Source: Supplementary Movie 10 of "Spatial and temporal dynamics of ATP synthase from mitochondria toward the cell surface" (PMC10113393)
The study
ATP synthase, normally a mitochondrial enzyme, has also been reported on the surface of cancer cells. The authors use proteomics, gene expression data and imaging of human lung cancer and neuroblastoma lines to ask how it gets there.

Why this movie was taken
It is one of a pair of live TIRF recordings, which look at the basal surface of the cells; the companion movie uses a mitochondrial outer membrane label. Here cells express Mito-GFP (green), GFP carrying the mitochondrial matrix targeting sequence of cytochrome c oxidase subunit VIII, which the authors use to follow the inner mitochondrial compartment. Red is most likely CellMask Deep Red, the plasma membrane dye used in the matching confocal assay. The cells are probably A549 lung cancer cells, as in that assay; the text does not name the line for this movie. No drug treatment is mentioned. Single merged panel, 100 frames, no printed clock or scale bar; the frame interval is not stated for the TIRF movies. Two white arrows stay at the same positions in the first and last frames; the available text does not say what they mark.

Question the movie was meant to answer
How do the position, shape and brightness of the GFP-labelled mitochondria change over time relative to the plasma membrane at the base of the cell?

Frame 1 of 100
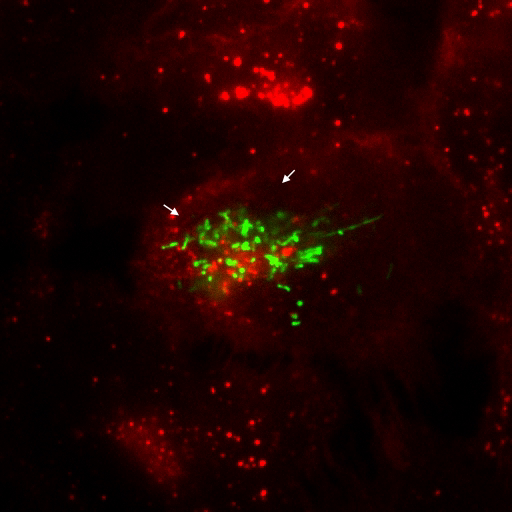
One cell here is making Mito-GFP, which is imported into the mitochondrial matrix, while its neighbours carry only the membrane dye, probably CellMask. ATP synthase sits in the inner membrane enclosing that matrix, so the reporter follows the compartment that holds the enzyme, not the enzyme itself. In animal cells generally, kinesin and dynein carry mitochondria along microtubules through Miro and TRAK adaptors, while fission and fusion set their length. The movie asks whether this traffic brings mitochondria to the plasma membrane, a possible route for ATP synthase to reach the surface. TIRF mainly excites the lowest few hundred nanometres, so Mito-GFP brightness partly reports closeness to the basal membrane.

At the start, the network is mostly central and looks fragmented: short rods, dots and clumps crowd together, although TIRF may hide links running higher in the cell. One long, thin mitochondrion reaches out from the cluster, probably along a microtubule, and a few short ones lie apart from it. The faint, blurred ones probably sit deeper. The dye labels the membrane weakly but marks bright puncta, probably endosomes or lysosomes that have internalised it, including a dense cluster in a neighbour. The zone at both arrow tips, between the cluster and a dye-rich band that may be the cell margin, holds no clear mitochondria yet.

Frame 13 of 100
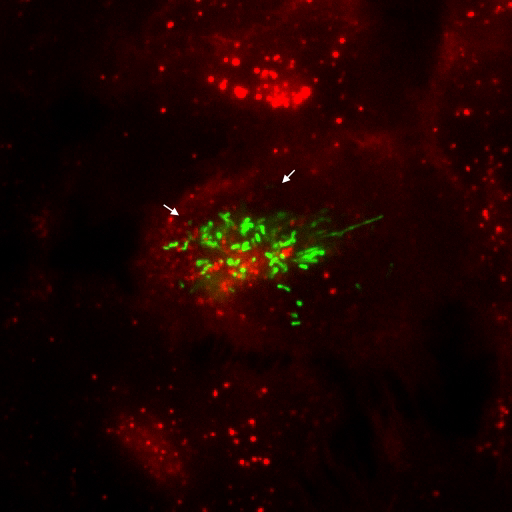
Most of the mitochondrial network stays in place, so it is probably tethered or paused rather than being carried outward. The central rods and clumps keep nearly the same layout, with only small shifts and bends, and the three short mitochondria below the cluster barely move. Most dye-filled puncta, in this cell and its neighbours, also linger near their starting sites, but a minority travel clearly farther than the mitochondria do, which fits motor-driven vesicle traffic continuing around a slower network.

The long, thin mitochondrion keeps its reach. The bright bead along it does not travel: it fades where it sits and is gone by about frame 9, while the whole tubule dims briefly and then recovers. A swelling there may have relaxed, or a small overlapping mitochondrion may have risen out of the TIRF layer.

Near the upper arrow tip, very faint Mito-GFP is present by about frame 9 and still there now; another weak spot lies just inside the left arrow. These may be mitochondria entering the TIRF layer, by descending or by moving sideways, but they are too dim to show contact with the membrane. The cluster shows no general brightening, so there is no sign of a mass approach to the basal surface.

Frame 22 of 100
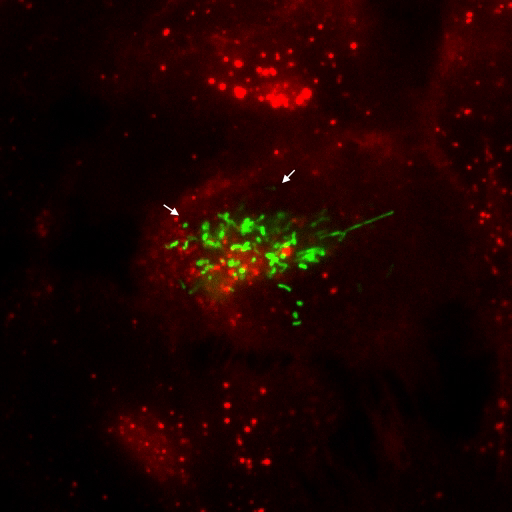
The long mitochondrion is now lengthening outward. Its far tip advances steadily in one direction, adding roughly a quarter to the part that projects beyond the cluster, while its base stays put, so it is stretching rather than sliding as a whole. Steady, straight extension suggests kinesin pulling along a microtubule; in other mammalian cells, KIF5B extends and retracts thin mitochondrial tubules this way [PMC7478960]. The tubule also brightens, so it has probably settled somewhat closer to the membrane too. A small fork appears at its base, near where the earlier bead had faded.

Beside the left arrow, the weak Mito-GFP spot has become a distinct dot about three times brighter, staying about the same distance from the arrow tip. The surrounding mitochondria do not brighten to match, so this small mitochondrion has probably moved closer to the basal membrane. The spot at the upper arrow is still dim but roughly doubles in brightness and shifts a little toward the arrow. Neither shows contact or fusion with the membrane.

Most of the cluster and the short mitochondria below it hold their positions, so movement is still confined to a few individual mitochondria.

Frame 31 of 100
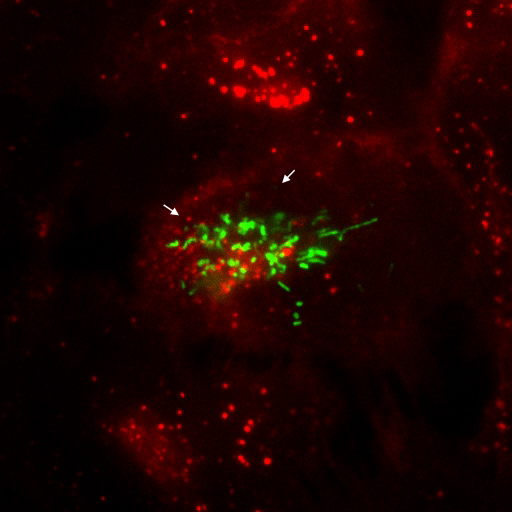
The long mitochondrion stops advancing and its end folds over. At frames 24 to 28 the outer tip bends sharply off its straight line like a hook, and the shaft behind it then draws back toward the cluster, losing about a third of its reach by now. The fork at its base stays almost in place, so the whole tubule is not sliding back. Kinesin may have lost its grip or track at the tip, letting membrane tension or dynein pull the end back; a bending microtubule could also carry it. Its summed Mito-GFP falls as it retreats, so part of the bent end may lie above the TIRF layer rather than having been reabsorbed.

The dot beside the left arrow drops to about a third of its brightness within a single frame near frame 24, then holds that lower level almost in place. No Mito-GFP spreads around it, as a release of matrix contents might produce, so a step away from the membrane is likelier. The spot at the upper arrow fades to about half.

At the cluster's upper edge, a faint strand that had been barely visible sharpens and points toward the dye-rich band. Most other mitochondria hold position.

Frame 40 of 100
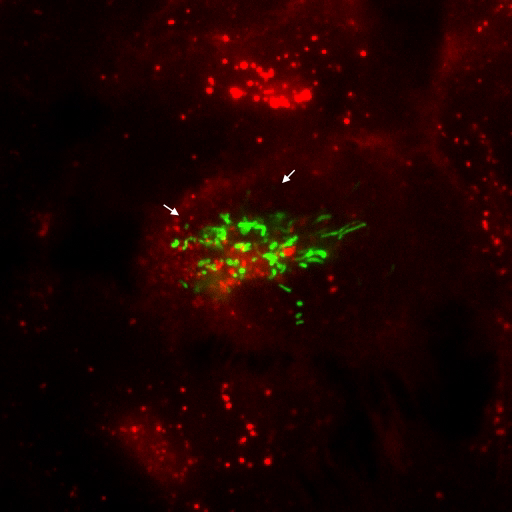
The long mitochondrion has folded back on itself like a hairpin. From about frame 32 a second, dimmer arm appears at its outer tip and lengthens back toward the cluster, reaching the fork by about frame 40, while the tip itself draws in only slowly. The two arms together are about as long as the straight tubule was, and Mito-GFP in the projecting part recovers. The earlier withdrawal was therefore largely folding, with little shortening, and the folded end probably lay out of the TIRF layer at first. Pulling of the free end back along a neighbouring microtubule by dynein, or buckling of a tubule held at its base, could both make this shape. A separate mitochondrion sliding in alongside is less likely, because the arm grows from the shared tip inward.

At the cluster's left edge, a short rod becomes more compact and rounded, probably by curling or bending.

The dot beside the left arrow regains some Mito-GFP brightness while staying nearly in place, so it probably drifts up and down near the basal membrane. The upper-arrow spot falls almost to background. The strand at the cluster's upper edge persists but does not advance, so there is still no sustained approach to the membrane.

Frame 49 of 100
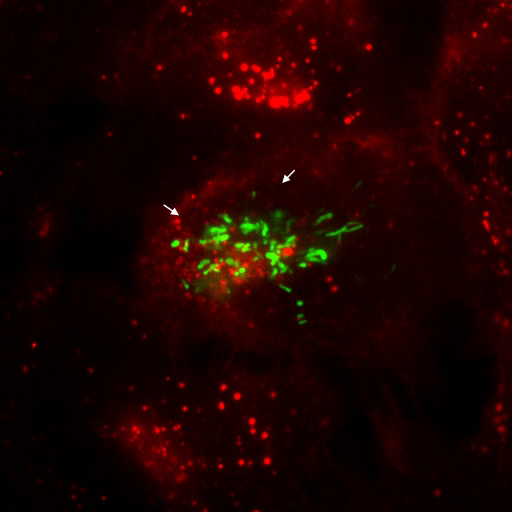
The folded mitochondrion closes into a narrow loop. Its two arms still share the bright outer tip, which has almost stopped retreating, and now the free inner end of the returning arm meets the shaft near the fork. The arms bow apart between these two points, as expected if both ends are held while the tubule is slightly compressed. Touching ends would look the same as fusion here, so I cannot tell whether the loop is sealed or only crosses itself.

At the cluster's upper edge, a clear Mito-GFP dot brightens just beside the tip of the faint strand, with almost no visible link back. It could be a fragment pinched off, but the connection may simply lie above the TIRF layer. A faint, isolated mitochondrion further out also brightens, probably by coming closer to the basal membrane.

The dot beside the left arrow flickers and is lost again, supporting transient visits rather than docking. A mitochondrion at the cluster's edge, below the loop, curls into a near-ring, and most of the cluster otherwise stays in place with only local bending.

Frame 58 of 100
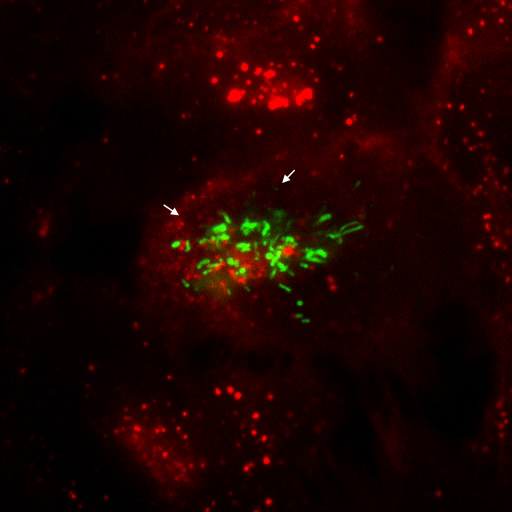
The mitochondria mostly reshape in place, and the approaches to the basal membrane remain brief. The folded mitochondrion beside the cluster keeps its reach and its closed outer tip, while the returning arm bows further from the shaft and stays dimmer, so it may lie slightly higher. A loop that stays joined at its tip favours one tubule folded in two over a pair of neighbours sliding past each other. Nearby, the curled mitochondrion at the cluster's edge begins to open from a near-ring, its two arms becoming distinct although a bright arc still bridges them at the outer end. Its attachments are probably shifting.

The Mito-GFP dot at the cluster's upper edge fades to about a third, while a very faint spot returns just inside the upper arrow. The first probably rose in the TIRF layer while the second settled into it; I cannot tell whether they are the same mitochondrion. Inside the left arrow, no distinct dot returns. Below the cluster, the lowest short mitochondrion slides slightly sideways, while most others stay anchored.

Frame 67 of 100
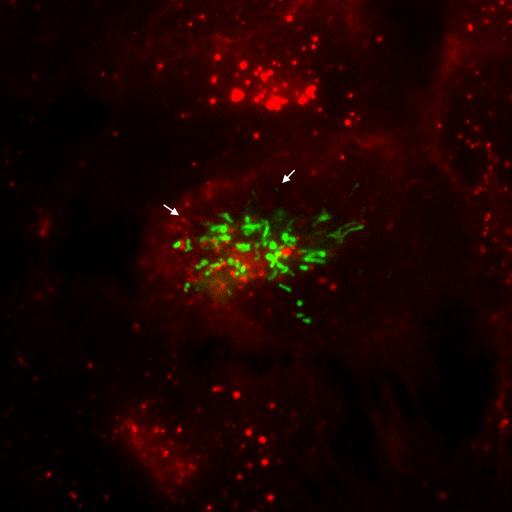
The mitochondria keep remodelling locally, still with no net move toward the plasma membrane. Beside the cluster, the curled mitochondrion opens at its outer end: the bright arc that closed it shrinks to a bead on the upper arm, while the two arms stay joined at their inner end, giving a V. The curve may have unbent or broken there; the two look alike at this resolution. The short rod above it grows a small spur from its outer end and looks like a wedge, perhaps a new tubule being drawn out.

The folded mitochondrion keeps its shared outer tip and its reach, and its shaft bends near the base, where the join to the cluster becomes fainter. No fusion or fission is shown.

The isolated mitochondrion beyond the cluster now shows as a longer, thinner thread, either stretching or tilting in the TIRF layer. At the upper arrow, the Mito-GFP spot persists in place but stays very faint, so this visit lasts longer without visible further approach. At the cluster's upper left, a thin, dim tubule is just becoming visible. No mitochondrion returns clearly inside the left arrow.

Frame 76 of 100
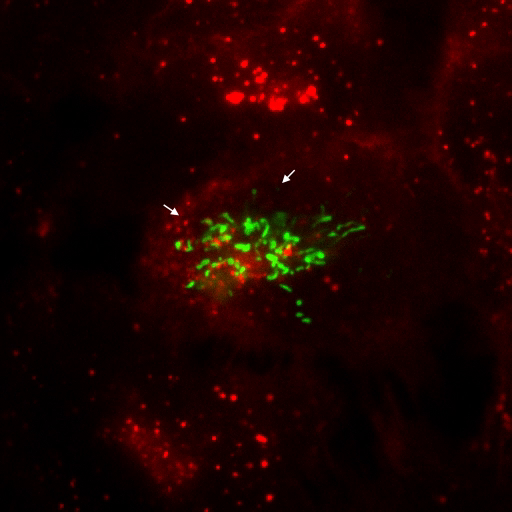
The folded mitochondrion comes loose from the cluster at its base. From about frame 72 the inner ends of its two arms part from the short rod they had met, and the returning arm ends in a small bead, while the outer tip stays joined. A fission event could do this, or the link may have thinned or risen out of the TIRF layer.

A small mitochondrion, or part of one, reappears in the basal layer at the cluster's upper edge: a distinct Mito-GFP dot forms at the outer end of a faint strand, much as around frame 49. Reappearance there with its neighbours steady favours a tip bobbing in and out of the TIRF layer. Meanwhile the spot at the upper arrow drops to less than half and the dim thread beyond the cluster is almost lost. These opposite changes suggest local movements in depth, not a cell-wide shift or bleaching alone.

The curled mitochondrion stays open at its outer end. The spur on the rod above draws out into a thin tubule, and the one at the cluster's upper left becomes clear. Only dye puncta occupy the area inside the left arrow, with no mitochondrial docking.

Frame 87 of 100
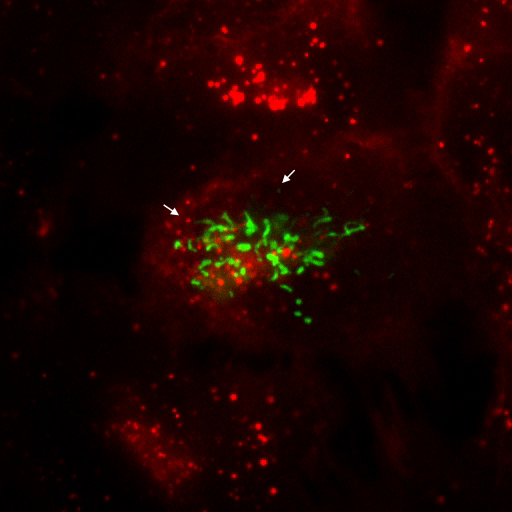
The thin, Mito-GFP-filled tubule at the cluster's upper left now extends a little toward the left arrow, mainly after frame 80, but it ends about its own length short of the arrow tip. Kinesin pulling or settling of a dim end into the TIRF layer could both do this; its continuity with the cluster distinguishes it from the isolated dot seen there earlier. Nearby, a compact clump draws out into a pointed tip and a neighbouring rod lengthens, so several mitochondria are being stretched or unbent locally.

The visits farther out stay brief. The dot at the cluster's upper edge fades and is gone by now, while the upper-arrow spot returns in place, about as bright as on its earlier visits. Bobbing in depth explains this better than travel between the two sites.

The folded mitochondrion's link to the cluster weakens further. Near frame 86 the loose inner end of its returning arm swings down onto the shaft, remaking a closed loop with a bright junction. At the cluster's lower left, a short rod reorients and moves inward. The curled mitochondrion stays open at its outer end. Such contacts still do not show fusion, and no mitochondrion visibly merges with the plasma membrane.

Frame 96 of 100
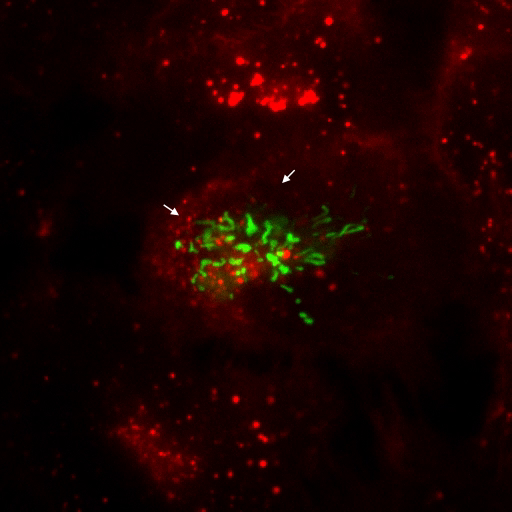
Mitochondria are still changing shape and contacts near the cluster, with no lasting advance toward the plasma membrane. Below the cluster, the second-lowest of the short mitochondria moves toward its lowest neighbour until the two touch end to end by about frame 91. This is the clearest approach between separate mitochondria so far, probably a short motor-driven move. Mitofusins and OPA1 could then fuse them, but the pair still looks pinched in the middle and shared matrix is not shown. At the lower left, the short rod lines up end to end with a hooked mitochondrion, with a narrow gap left between them.

The folded mitochondrion, cut off from the cluster around frame 89, touches the short rod at its base again from about frame 92, while its loop narrows. The nearby curled mitochondrion closes into a ring by about frame 94, then flattens and dims locally, probably because it lifts slightly away from the membrane.

The tubule pointing toward the left arrow holds its reach, so its outward movement has stalled. At the upper arrow, the Mito-GFP spot is about as bright as it ever gets near frame 91, then is lost by about frame 95, while the thread beyond the cluster becomes clearer. These opposite changes again suggest local movement in depth, not docking.

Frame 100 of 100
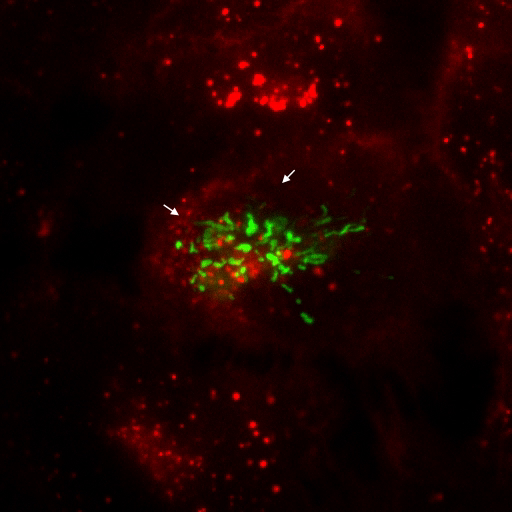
The mitochondria end the movie still remodelling within the cluster, with no sustained delivery to the basal membrane. Below the cluster, the two short mitochondria that had met end to end now look like one smooth rod, their pinch almost gone. This strengthens the case for fusion, though tight overlap could look the same without evidence of matrix mixing.

At the cluster's lower left, the hooked mitochondrion and the short rod beside it keep their places, while a small separate mitochondrion next to them brightens. It was already there as a dim dot, so it has probably settled closer to the membrane; there is no sign that it split from the hook.

The folded mitochondrion remains a narrow, crossed loop, now continuous in appearance with the short rod at its base. Its neighbour stays a flattened ring and remains dim. The tubule near the left arrow reaches no further. A short, faint strand stays at the cluster's upper edge, and nothing distinct returns to the upper arrow. Overall, this cell shows brief, local approaches to the membrane; contact or transfer of ATP synthase remains undemonstrated.

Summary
Mito-GFP marks the mitochondrial matrix, enclosed by the inner membrane that normally holds ATP synthase. In this one expressing cell, short mitochondria stay clustered centrally and mostly reshape in place, while some dye-filled puncta, probably endosomes or lysosomes, travel farther around them. The network is therefore probably tethered or paused, with motors moving only a few members.

One long mitochondrion extends until about frame 23. Its tip then hooks over and draws back, and from frame 32 a second arm grows inward from that tip, so the tubule has folded into a hairpin. The arms close into a loop by 49, come loose from the cluster between about 72 and 90, and touch it again from 92. Faint mitochondria come and go beyond the cluster: beside the left arrow (brightest near 22, abruptly dimmer at 24, lost by 49), at the cluster's upper edge (49 and 76) and at the upper arrow (about 22, 58 to 73, and 87 to 94). They probably move in and out of the TIRF layer. A thin tubule, visible from about 67, extends a little toward the left arrow after 80, then stalls. Two short mitochondria meet by frame 91 and look like one rod at 100, possibly fused.

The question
Partly answered. Position, shape and brightness all change, but locally and mostly reversibly, with no sustained or network-wide advance toward the membrane. Frames 13 to 49 show the visit beside the left arrow; 49, 58 and 76 show those at the upper edge; 87 to 100 show the stalled tubule. The movie's own caption calls it an observation of mitochondrial inner membrane-plasma membrane fusion. The spots near the arrows, like the brief dots near the arrows in the companion outer-membrane movie, are probably what is meant. Here they show proximity: the left dot's sudden dimming leaves no spread of Mito-GFP and is partly reversed later, which a depth change explains without fusion.

Many mitochondria are already sharp and bright at frame 1, so they may lie near the basal membrane throughout; the cell margin is not the only membrane they could reach. TIRF cannot resolve contact or fusion here, bleaching or focus drift could alter brightness (the cluster dims by about a tenth, mostly late), and ATP synthase is unlabelled. Without frame interval or scale, speeds are unknown. Delivery to the surface is not shown.

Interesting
1. A large dye-filled compartment stays lodged among the mitochondria throughout, while some smaller puncta move. It could be a lysosome held by mitochondrial contacts; in other cells lysosomes are recruited to sites of mitochondrial division [PMC8429648], and contacts last longer when Rab7 GTP hydrolysis is impaired [PMC7985376]. Persistence: sure; tethering: low, since crowding could explain it. Test with LAMP1 labelling, a split-GFP contact sensor and a Rab7 mutant that prolongs contacts.

2. A mitochondrial tip reappears at almost the same place at the upper edge of the cluster near frames 49 and 76. A local tether or microtubule track may guide it. Recurrence: fairly sure; same mitochondrion: low. Test with variable-angle TIRF plus epifluorescence, microtubule and ER labels, and nocodazole.

3. The extended tubule folds back into a hairpin instead of simply shortening. Its tip may have been captured by dynein on a neighbouring track, or the tubule may have buckled; in other cells, rod-like mitochondria shorten during dynein-directed runs but keep their length in kinesin-directed ones [PMC6013701]. Folding: fairly sure; motor: low. Test with a microtubule label, dynein inhibition, and photoactivated matrix GFP in one arm to see whether the loop is sealed.

